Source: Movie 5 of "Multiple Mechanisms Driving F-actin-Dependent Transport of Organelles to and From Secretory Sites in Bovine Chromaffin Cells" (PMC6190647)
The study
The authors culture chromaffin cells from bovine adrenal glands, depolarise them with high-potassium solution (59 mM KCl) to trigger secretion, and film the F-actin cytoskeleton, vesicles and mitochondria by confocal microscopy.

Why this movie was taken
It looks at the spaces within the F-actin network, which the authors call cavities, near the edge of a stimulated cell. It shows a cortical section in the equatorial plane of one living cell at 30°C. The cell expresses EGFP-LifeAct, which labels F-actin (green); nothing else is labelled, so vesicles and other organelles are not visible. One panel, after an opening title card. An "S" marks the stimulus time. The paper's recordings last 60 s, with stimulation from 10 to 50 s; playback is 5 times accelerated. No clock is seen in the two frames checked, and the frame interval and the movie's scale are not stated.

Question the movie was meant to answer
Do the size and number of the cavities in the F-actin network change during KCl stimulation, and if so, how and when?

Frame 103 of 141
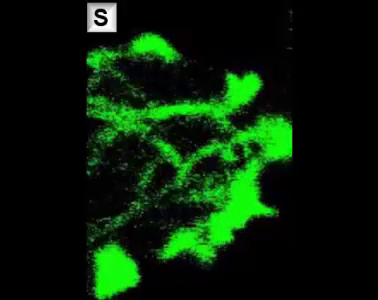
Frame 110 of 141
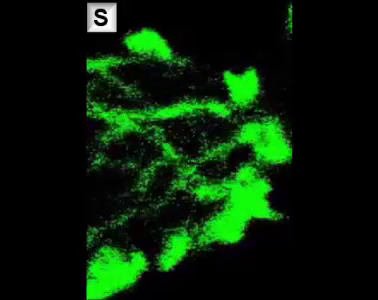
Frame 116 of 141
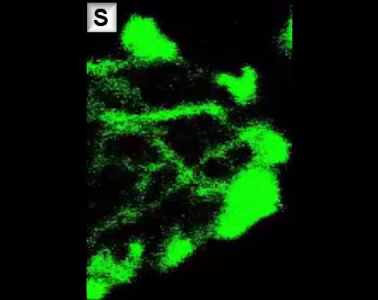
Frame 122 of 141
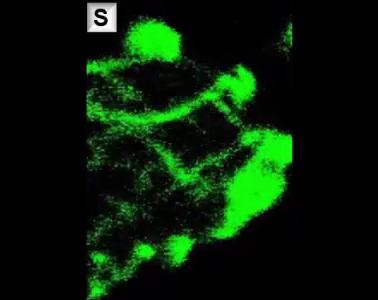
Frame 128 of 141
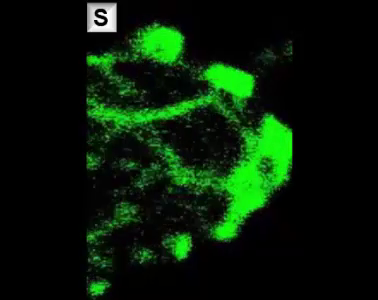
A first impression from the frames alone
The main cavity grows as its partition reverses curvature, while the neighbouring space is lost. Seen: up to about frame 102 the strand arches into the main cavity. It is nearly straight at 113-122, and by 129-141 the wall on that side bows the other way, toward the lower periphery. The elongated neighbouring space narrows to a slit and disappears, and the V-shaped corner relaxes into a smooth arc. The enlarged space persists after S ends. Inference: simple severing would remove a wall without bending it the opposite way. A reversal through straight resembles a foam-like wall moved by unequal tension, or by something unlabelled pushing from inside. Growth of one cavity at the direct expense of another would explain why size changes clearly while number shows no steady trend. The cause is not shown, and one cell cannot link it to potassium.

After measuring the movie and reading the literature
Two actin compartments merge as their walls join
In one stimulated adrenal cell, seen once, the actin wall between two neighbouring spaces drifts across the smaller space, bows the other way for a few seconds, and then disappears at that space's far wall, apparently by joining it, so two spaces become one large one.

This is one event in one cell. No unstimulated control, z-stack, myosin II or organelle label is available for it, so cause, force and potassium dependence are untested.

Beneath the membrane of a chromaffin cell, F-actin strands enclose dark spaces. The first reader proposed that a strand separating two spaces reverses its curvature as one grows and the other vanishes. The event is real, but its end was misread.

The S mark covers 40 frames, matching the 40-s stimulus, so frames are about one second apart and t = frame - 81. Before stimulation the strand arches slightly into the main cavity (-1.8 px against its ends, SD 0.5). It then drifts across the neighbouring space, passes through straight near t = 37-41 s, and bows the other way, reaching +3.3 px at t = 44 s. A true reversal occurs, but it is small and lasts seconds.

Between frames 125 and 126 the strand vanishes from mid-space and one wall remains some 20 px away. Kymographs and peak tracking show that this wall was there already: the far wall of the smaller space, approaching from the other side. The late arc is therefore mainly that far wall. Whether the strand joined it is inferred. Mid-strand signal falls from 1,004 to 178 while the far wall gains 683 and the total changes by 2.6%, which fits joining. Against this, one line loses 11%, a wider window falls within error, totals near the corner are noisy, the far zone is partly saturated, and the peripheral band moves in. The main cavity first shrank, then stepped from 4,584 to 6,536 px2; the two spaces together were near 6,200-6,500 px2 from frame 110 to 126, but about 8,000 at stimulus onset.

The paper reports larger and fewer cavities, and Fig. 5A outlines the merged cavity, but the passages read do not describe merging. By eye, Fig. 5A panels are in a different order from the movie: those marked 55 and 60 s match movie frames at about 21 and 35 s, before the merger, whereas the movie's last frames keep the large cavity. In the movie, then, this cavity does not recover by 60 s. Whether the averages are affected is unknown.

Bundle zipping and coalescence are known in vitro (PMC4364982) and arc fusion in migrating cells (PMC7877910). None of three other movies viewed showed a repeat. What is left as new is a single case in a chromaffin cortex. Tracking strand pairs in the original stacks, with myosin II and organelles labelled and unstimulated cells compared, would decide.

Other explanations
1. Strand severed or depolymerised at 125-126 after drifting close. For: gone within one 1-s frame; ridge height had dimmed from about 200 to about 60-100. Against: far-wall gain accompanies strand loss. Likelihood 0.2.
2. Focus or z change showing another filament layer. For: single plane, large changes in the bright peripheral patches, gradual dimming. Against: continuous tracks over more than 40 frames; the far wall is visible before the strand goes. Likelihood 0.15.
3. One foam-like wall reversing all the way under tension or pushed by an organelle (first reader). For: the 3-px reversal in 120-125. Against: the late arc is largely the pre-existing far wall. Organelle push not testable. Likelihood 0.1 or less as the full explanation.
4. Splice or threshold artefact: rejected (smooth frame differences; ridge positions need no threshold).
5. Spontaneous remodelling unrelated to KCl: cannot be excluded (10 s of pre-stimulus record, 1 cell). This concerns cause, not the event.

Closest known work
Nearest: PMC6190647 (source, opened): same cell, same net outcome (larger, fewer cavities); it lacks the wall-by-wall sequence.
Nearest for mechanism: PMC4364982 (opened passages): bundles coalesce into bigger ones and zip on contact, in vitro with Mg2+, PEG or filamin; no living cell or secretion.
PMC7877910 (opened passages): reviews fusion of transverse arcs into thicker bundles in migrating cells; different cells, slower.
PMC4714978 (not opened, abstract opening only): lateral fusion of arcs under myosin II.
PMC5748413 (opened passages): chromaffin F-actin cages, myosin II, F-actin-free spaces on prolonged stimulation; no merging in the passages read.
Left as new: one observed case of two chromaffin cortical cavities becoming one as their walls converge. Searches 22-24, 27, 28, 31-33 found no such report; weak evidence of absence.

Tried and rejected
Fixed-threshold cavity segmentation and counting: leaks to the border, and dimming biases area, so no count of cavities over time was obtained. Quadratic curvature fit: unstable in 113-122; replaced by chord-relative midpoint. Splice and repeat test: negative. Cortex-parallel strand in Movie 7: fades near the cortex, joining not established, not counted. Conversion to micrometres not used: the Fig. 5 scale bar implies about 97 movie px per um, making strands thinner than expected for confocal resolution.

